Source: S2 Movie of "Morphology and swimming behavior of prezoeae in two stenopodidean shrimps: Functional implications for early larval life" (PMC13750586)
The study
The authors collected egg-bearing females of two stenopodidean shrimps in Japan, a deep-sea sponge-associate (Spongicola venustus) and a shallow-water free-living species (Stenopus hispidus), and kept them in aquaria until the eggs hatched. They describe the prezoea, a brief stage around hatching in which the body is enclosed in a thin embryonic cuticle, and compare its form and behaviour with the next stage, the first zoea.

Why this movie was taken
It records a live, untreated Stenopus hispidus larva, starting in the prezoeal stage, to document its swimming and the passage to the first zoea. It was filmed with a Nikon D5600 camera; the methods describe this camera mounted on a stereomicroscope. There is a single view, with no stain or fluorescent marker; colours are natural. Magnification and viewing angle may vary. No scale bar or clock is visible in the frames supplied; playback speed and this larva's water temperature are not stated. Adults were kept at 24–26°C.

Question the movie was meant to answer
How does the newly hatched larva move, and what changes, if any, occur in its body, appendages and covering during the recording?

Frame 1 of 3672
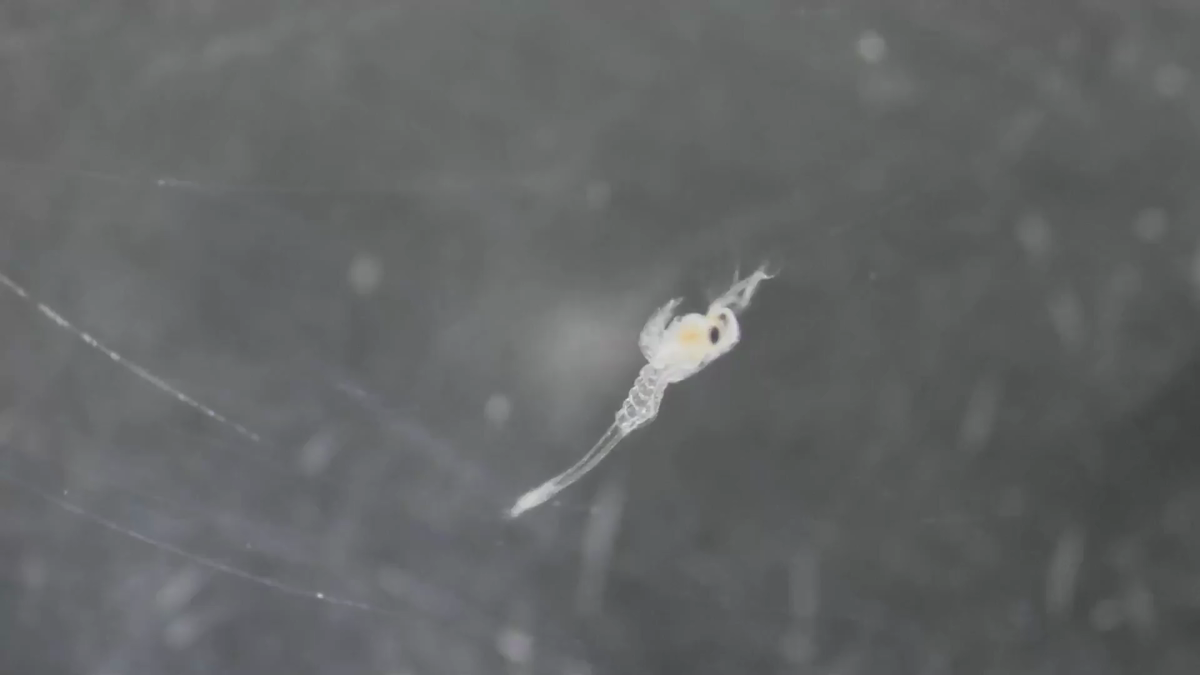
The system is a newly hatched *Stenopus hispidus* larva, which has to move through water while still wrapped in its last embryonic cuticle. Beneath that sheath lies the first zoea. In decapod prezoeae generally, the spines and setae of the next stage are folded or telescoped inside the cuticle, so the limbs have little paddle area until it is shed. First zoeae typically swim by beating the feathery outer branches of their thoracic limbs, the maxillipeds. The movie can test whether the prezoea swims differently, perhaps with its antennae or pleon, and whether the propulsion changes when the cuticle comes off.

The larva is suspended in the water with its pleon almost straight, so it is already out of the curled posture of an embryo in the egg. Its pigmented eye is well developed, and the yellow-orange mass in the cephalothorax is probably remaining yolk, food for a larva that may not yet feed. Slender appendages, probably antennae, reach ahead of the eyes, while a compact bundle of probable maxillipeds projects from the thorax. The long, transparent pleon ends in a narrow telson that is not fanned out, which fits a furled prezoeal telson but could also be a side view. The cuticle itself is not resolved, and one frame cannot show which limbs are beating.

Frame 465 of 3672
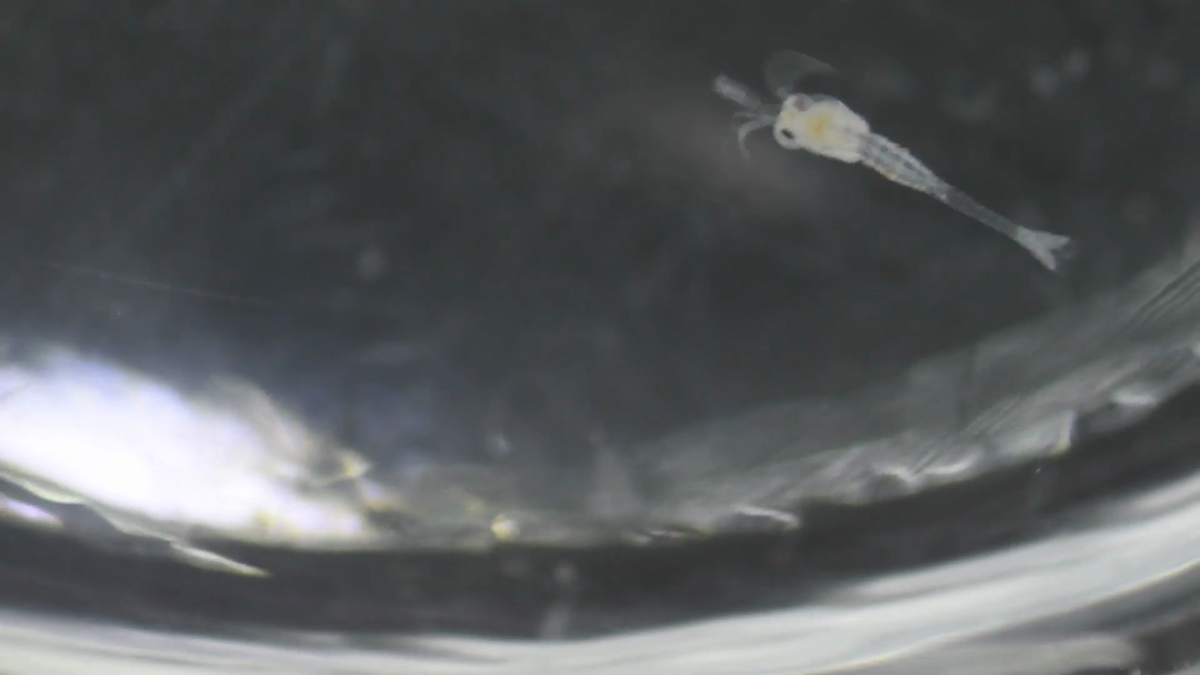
The larva is actively swimming and turning, and its head appendages are probably supplying at least part of the thrust. It heads toward the dish wall, turns away, approaches again and finally faces back into open water; since the wall marks these changes, they are not just camera movement. Beside one eye, an appendage is now smeared into a broad arc while the pleon stays sharp, so a limb is moving fast over a comparatively still body. Its position near the head suggests an antenna, though a maxilliped swung forward could look similar. The pleon is straight or gently bent in these views, giving no sign of tail-flip propulsion, but brief flexions could fall between them.

Seen from above, the telson is clearly forked, so its narrow outline at the start was probably a side view, not evidence of furling. The yellow-orange reserve remains. No cuticle is seen coming away, and the covering is still unresolved, so a molt cannot be placed here.

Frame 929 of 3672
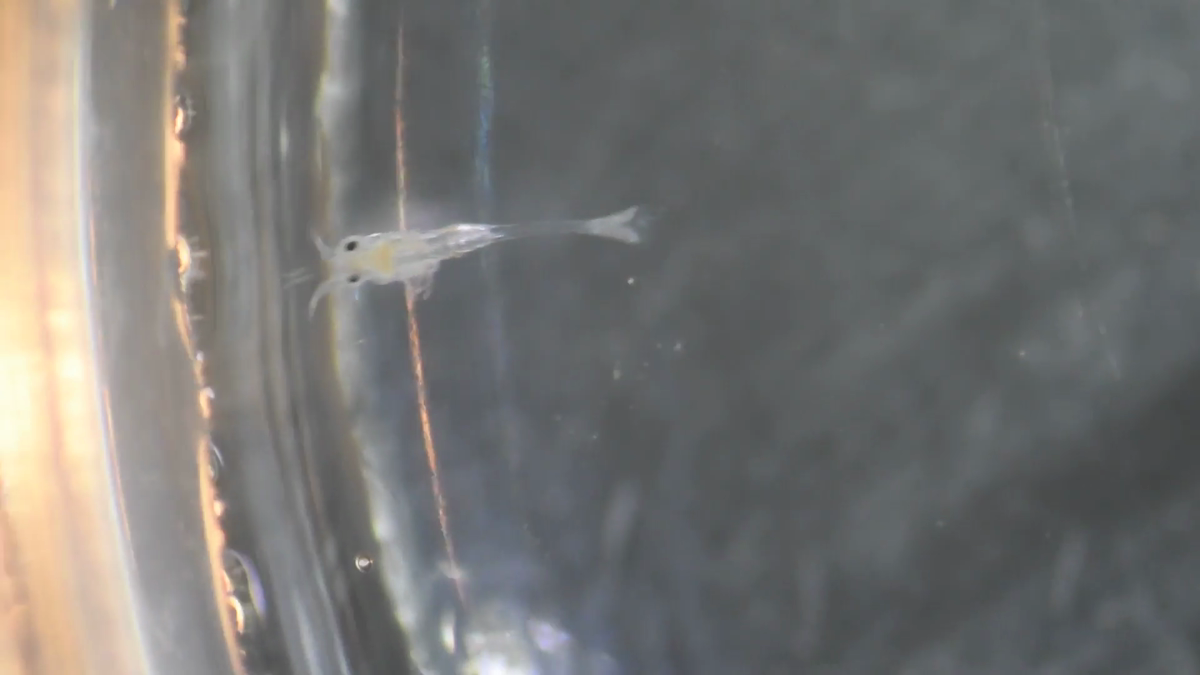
The larva is still swimming and reorienting. It heads toward the dish wall, turns back, and finally faces the wall again with its antennae spread to either side of the head. At one point the pleon is bent sharply, almost at a right angle to the cephalothorax, then is nearly straight again in later views. Flexor muscles in the segmented pleon are therefore working, and the bend probably helps swing the body through a turn. A single flexed pose does not show a propulsive tail flip, but my earlier picture of a straight or only gently bent pleon was too limited.

Thoracic appendages, probably maxillipeds, project at times from the side of the body, so they may share the thrust with the antennae; the stroke itself is not resolved. The repeated returns to the wall could reflect attraction to light or simply confinement. The yellow-orange reserve persists, and no cuticle is seen being shed, so there is no evidence yet of passage to the first zoea.

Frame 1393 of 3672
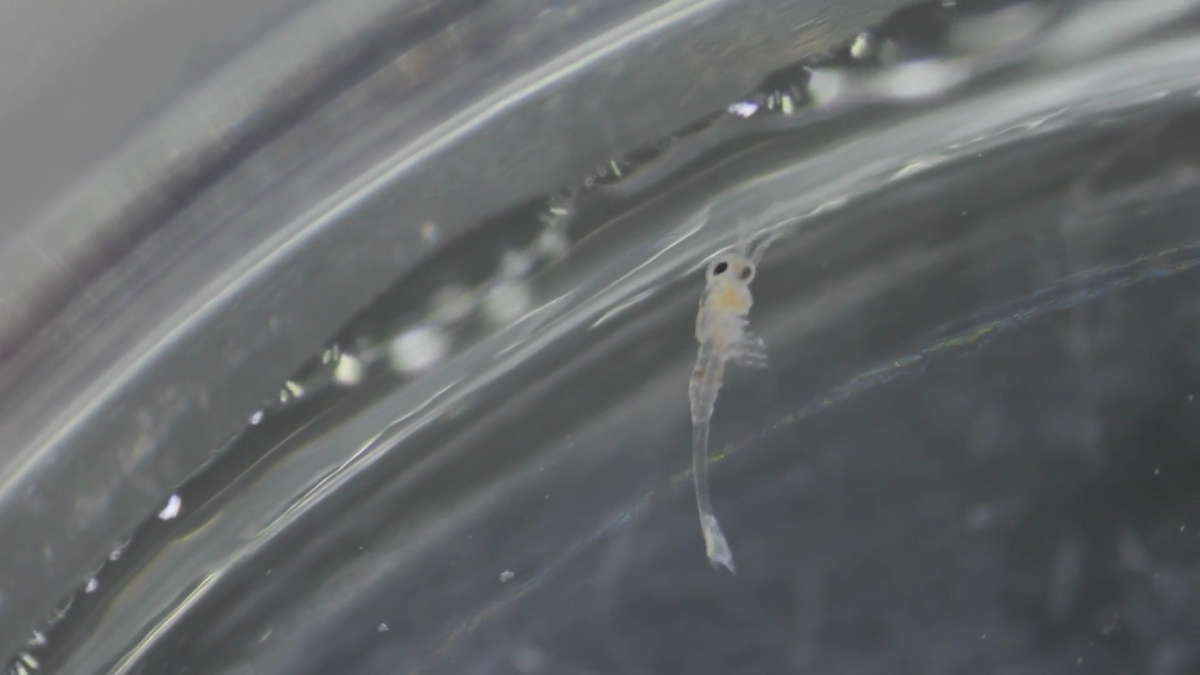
The larva is still swimming freely, and it makes headway head-first. It runs alongside the wall, reverses to face open water, then advances toward another stretch of the rim, where its head now lies close to the wall. Its position shifts relative to the rim along the direction it faces, so camera movement alone does not explain this. Head-first travel fits a rowing stroke in which the antennae reach forward and sweep back. These appendages are caught at different angles, from spread sideways to extended ahead of the eyes, although stroke order is not resolved.

As the body rolls into an oblique view, several separate thoracic limbs, probably maxillipeds, stand out from one side. They are no longer seen as one compact bundle, but that could be viewing angle; whether they contribute thrust remains open. The pleon trails with a gentle curve, perhaps helping to steer. The yellow-orange reserve remains, and no shed cuticle or lasting change in form marks a molt.

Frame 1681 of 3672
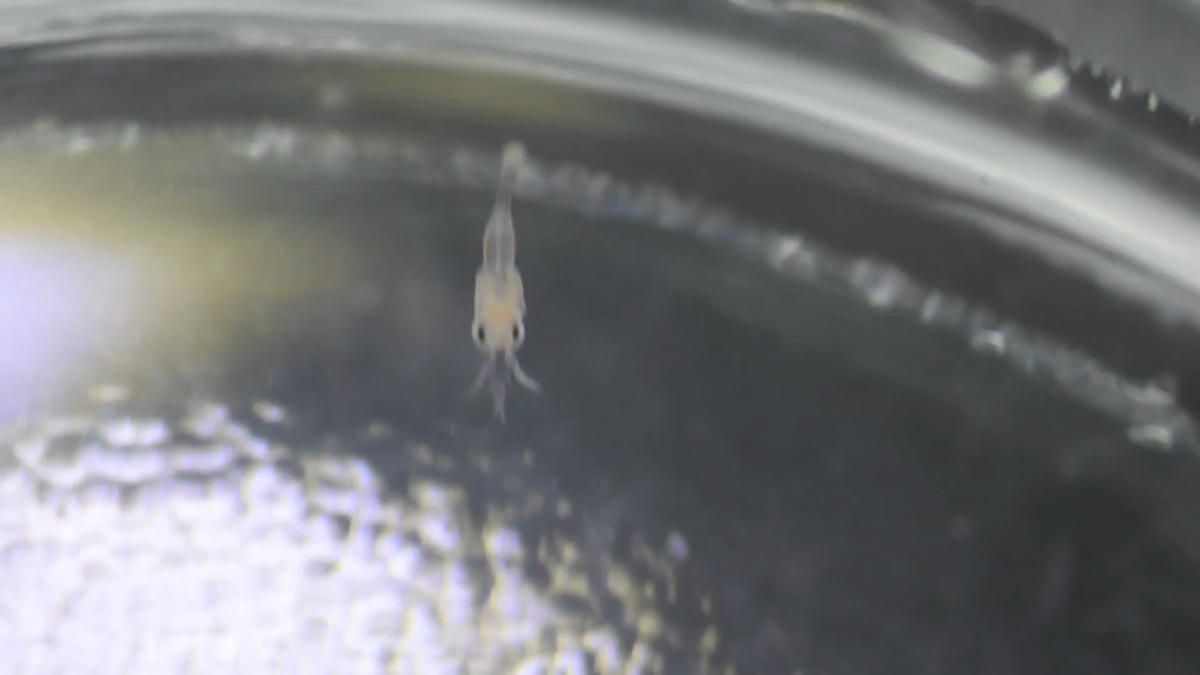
The larva keeps swimming, but its travel is not always head-first as I described earlier. With its head facing the wall, it first slips almost broadside along the rim, and the whole body, pleon included, shifts relative to fixed marks on the wall. The wall probably blocks forward progress and deflects the thrust, though an uneven stroke or water flow could do the same. Only then does it swing its head parallel to the rim and finally round toward open water. The pleon is straight as the turn begins, but it bends clearly as the head comes round, with its tip hooked, and straightens again once the larva faces away. Flexor muscles are therefore active during the sharpest part of the turn, and the bend probably helps pivot the body; unequal beating of left and right appendages may contribute as well.

Facing away, the larva holds its head appendages in a nearly symmetrical fork ahead of the eyes, with slender structures between them, a posture that fits the forward reach before a paired backstroke. The probable maxillipeds, which projected from one side before, are now hidden, most likely beneath the thorax, and the pleon looks shorter because it is tilted. The yellow-orange reserve remains, and no molt is visible.

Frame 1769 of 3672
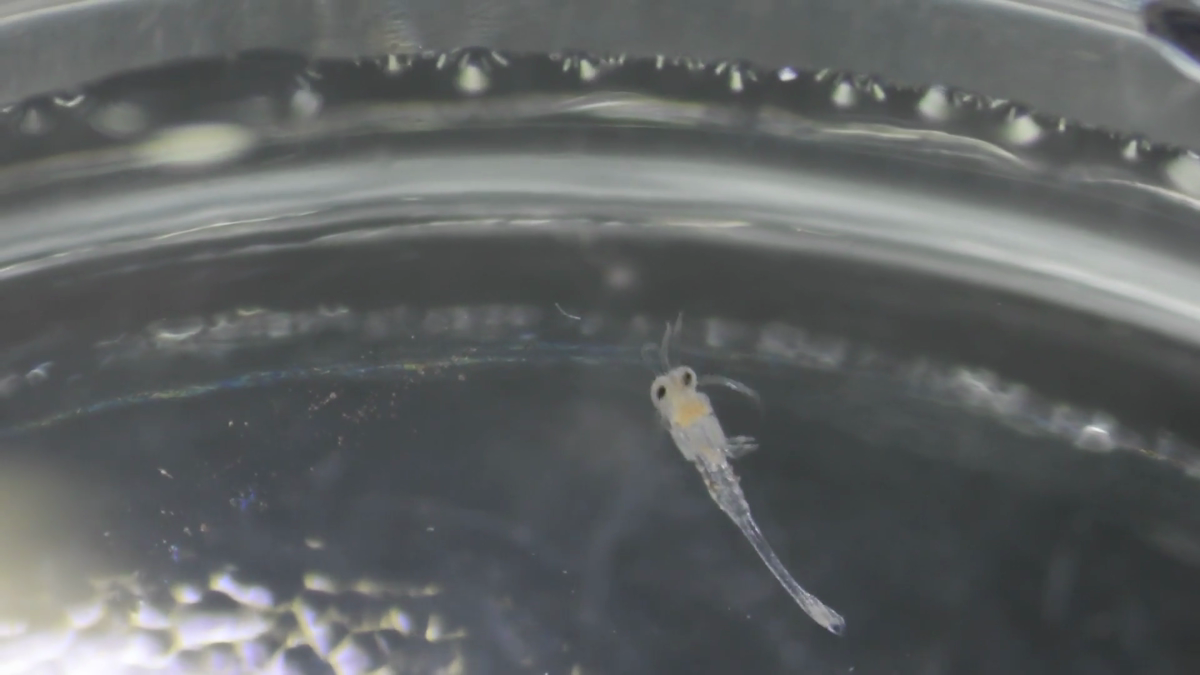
The larva makes a U-turn back to the wall, first rotating and then driving forward. From facing open water it swings round in one continuous direction until its head points at the rim again. It then makes little headway while its pleon, hooked at the tip late in the turn, straightens; only afterwards does it surge head-first toward the wall and slow close to it. Extending the pleon therefore brings little immediate travel, so it probably trims or streamlines the body while limbs supply the thrust. Part of the pleon's apparent lengthening is probably change in tilt.

Near the wall, one long head appendage is swept out and back in an arc while others still point ahead of the eyes. This fits an antennal backstroke, perhaps uneven between sides, though the wall could be deflecting it. Probable maxillipeds again project from the rear of the cephalothorax, supporting my view that tilt had hidden them. The yellow-orange reserve persists, the telson is not broadly fanned, and no shed cuticle marks a molt.

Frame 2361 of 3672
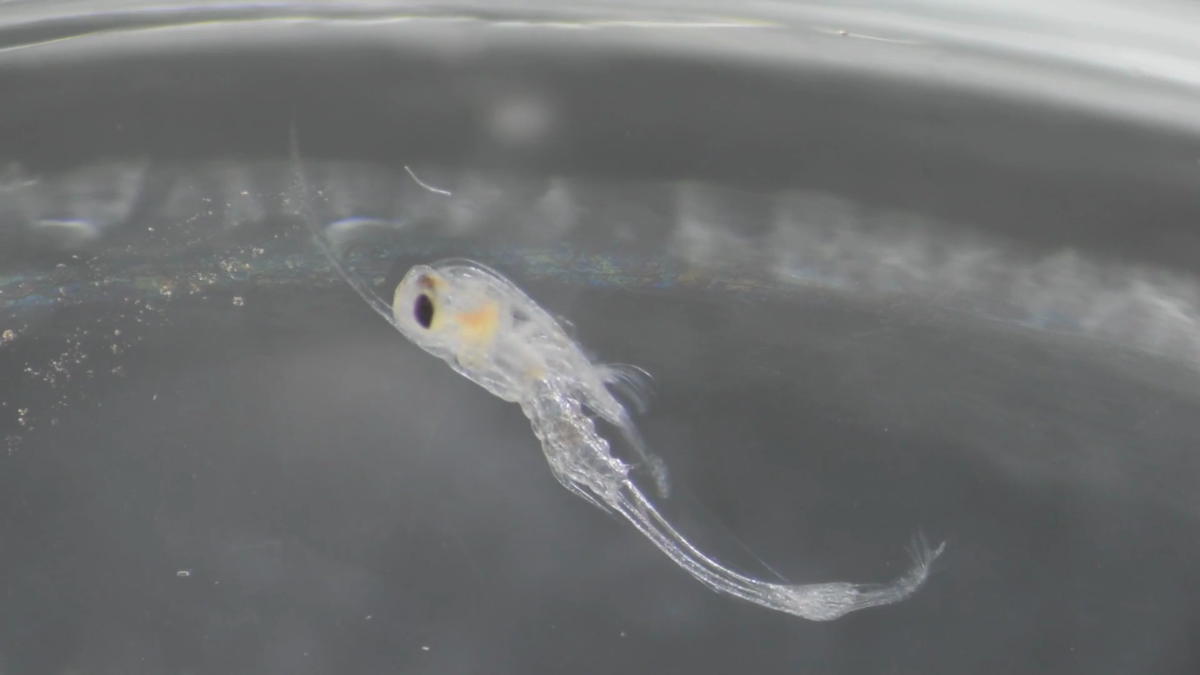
The prezoea has begun to shed its cuticle beside the wall, so this halt is the opening of the molt rather than a simple rest. Soon after reaching the rim it folds back the head appendages that had been spread and sweeping, laying them along the cephalothorax by about frame 1940, and rowing stops. A long, thin process then unbends ahead of the eyes. At first it curls back like a hook, then it arches, and by the end it points almost straight forward. It is very probably the rostrum, which would have been folded under the covering; in a companion recording of *Spongicola venustus* the authors describe the rostrum extending at this same step. Body fluid pressure could drive it, but nothing here reports that.

The old covering meanwhile slides tailward. A translucent sleeve with a branched end projects beyond the base of the telson and lengthens, so the hooked tip is loosened sheath rather than flexed pleon. Beside the pleon, the bristly ends of the folded limbs and their sheaths slip rearward and fan out. A fine straight thread runs from near them to the telson, probably the membrane connecting limb sheaths to telson sheath, through which pleon movement could pull the limbs' covering off. The larva also rolls from a two-eyed view into profile, while its head barely shifts against the wall marks. The limbs themselves are still folded, and the yellow-orange reserve remains.

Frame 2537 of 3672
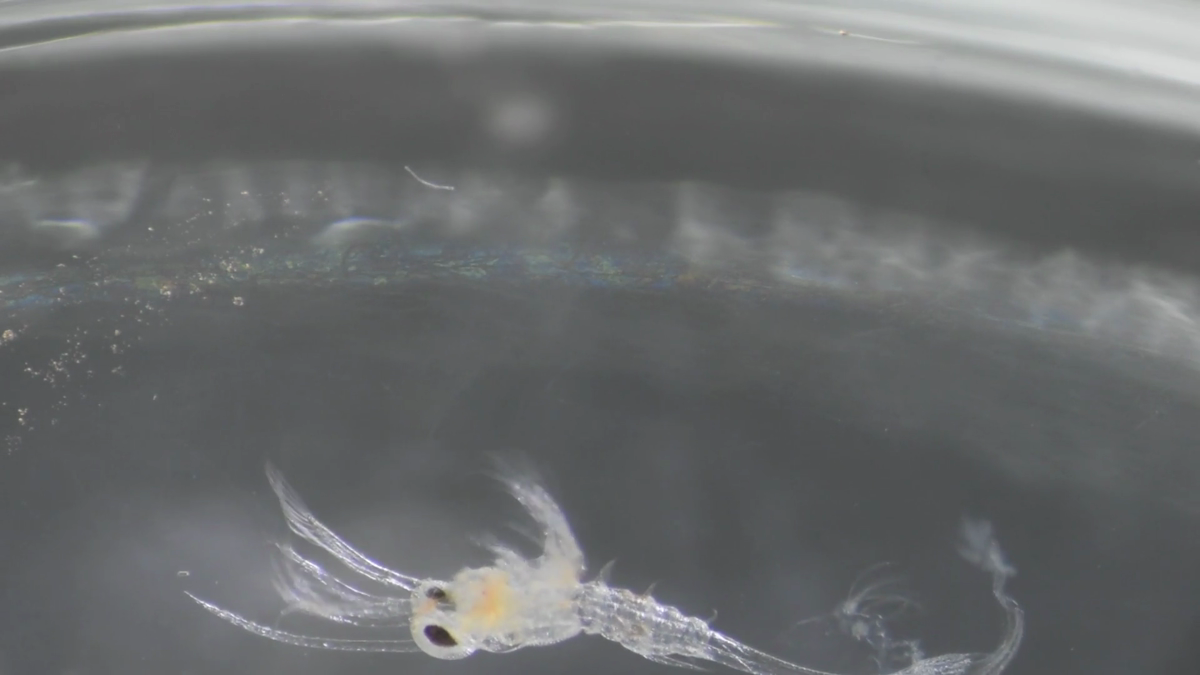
The larva is molting from prezoea to first zoea, and its limbs now come out of the old cuticle. At first the head and thoracic appendages lie swept back along the body, their bristly ends bunched beside the pleon. Then, at about frame 2400, they spring free almost together: thoracic limbs, probably maxillipeds, splay outward, and head appendages swing forward ahead of the eyes, some before others. A crumpled, empty-looking wisp stays behind beside the pleon, the emptied limb sheaths. The limbs' own forward pull and the thread tethering their sheaths to the telson probably work together, and the setae unfold as they clear the sheath.

For about 100 frames the larva then stays where it is and exercises its limbs. One head appendage sweeps back and forward several times while others hold still, and the thoracic limbs open and close. It gains no headway, so this looks more like loosening or testing new joints than swimming.

The larva then jerks and leaves the wall, with broad, feathery head appendages and raised thoracic limbs, a much larger paddle area. The telson sheath and the emptied limb sheaths are still attached at the telson, so detachment is incomplete. Whether the limbs now drive a new swimming stroke is unresolved.

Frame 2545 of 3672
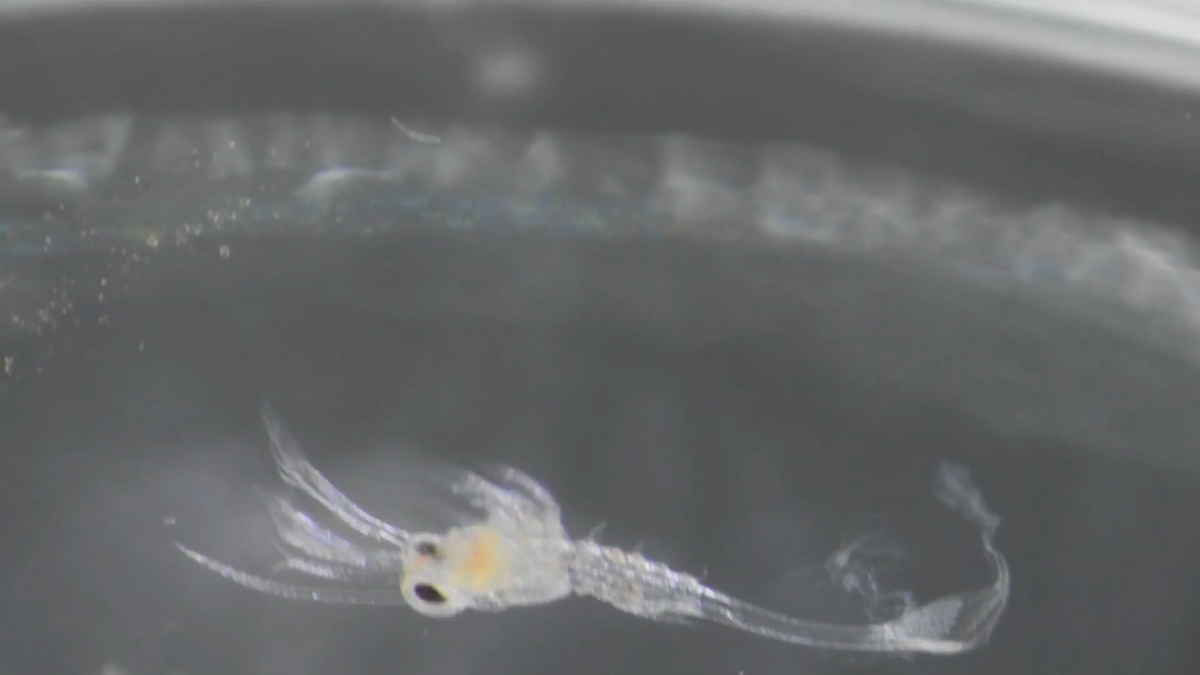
The freshly freed thoracic limbs, probably maxillipeds, keep moving while the head appendages rest, so the two sets are now used separately. Over these few frames the thoracic limbs go from standing out sideways to folding forward beside the cephalothorax, with separate branches visible and blur ahead of them as they go. Meanwhile the feathery head appendages hold almost still ahead of the eyes. The limb muscles are therefore working independently of the antennae, which fits propulsion passing from antennae to maxillipeds, but one forward sweep does not establish a rhythmic beat.

The larva gains no clear headway, since body and rim shift together as the view moves. A forward sweep would probably be the recovery phase, with thrust coming on the backstroke; it could also be a tug to free the body. The fan-like telson is now in view, with crumpled cuticle still trailing from it, so the posterior end remains tethered and the molt is unfinished.

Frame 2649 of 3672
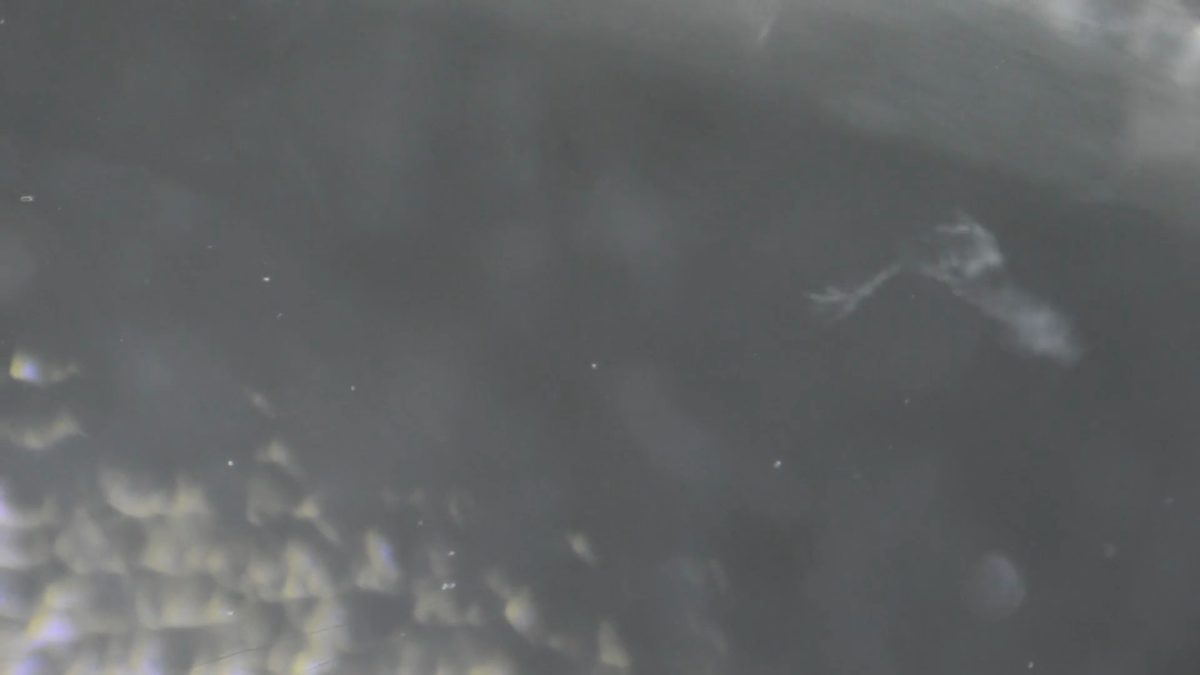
The larva sheds the last of its prezoeal cuticle from the telson and leaves as a first zoea. First it stays tethered: crumpled sheath still clings to the telson while the thoracic limbs, probably maxillipeds, fold down, stand out again, then sweep toward the head. These repeated strokes strengthen the case for a limb beat, though with little headway they may have been tugs. The whole body also jerks once early on without coming free.

Near the end the cephalothorax swings while the telson and sheath shift much less, as if the body were pulling against a drag at its tail. The larva then rolls into profile with its pleon arched, and the old covering is bunched around the telson tip. By the next view, at most about seven frames later, it has left a field whose background stays fixed. A translucent remnant with branching ends, lacking eyes and yellow-orange reserve, lies near the telson's last position; the branches are probably emptied limb sheaths. Release is thus abrupt after prolonged tethering. A pleon stroke is the likeliest cause, since a companion recording of *Spongicola venustus* is described as shedding the telson cuticle by vigorous pleonal movements, but the decisive stroke falls between views.

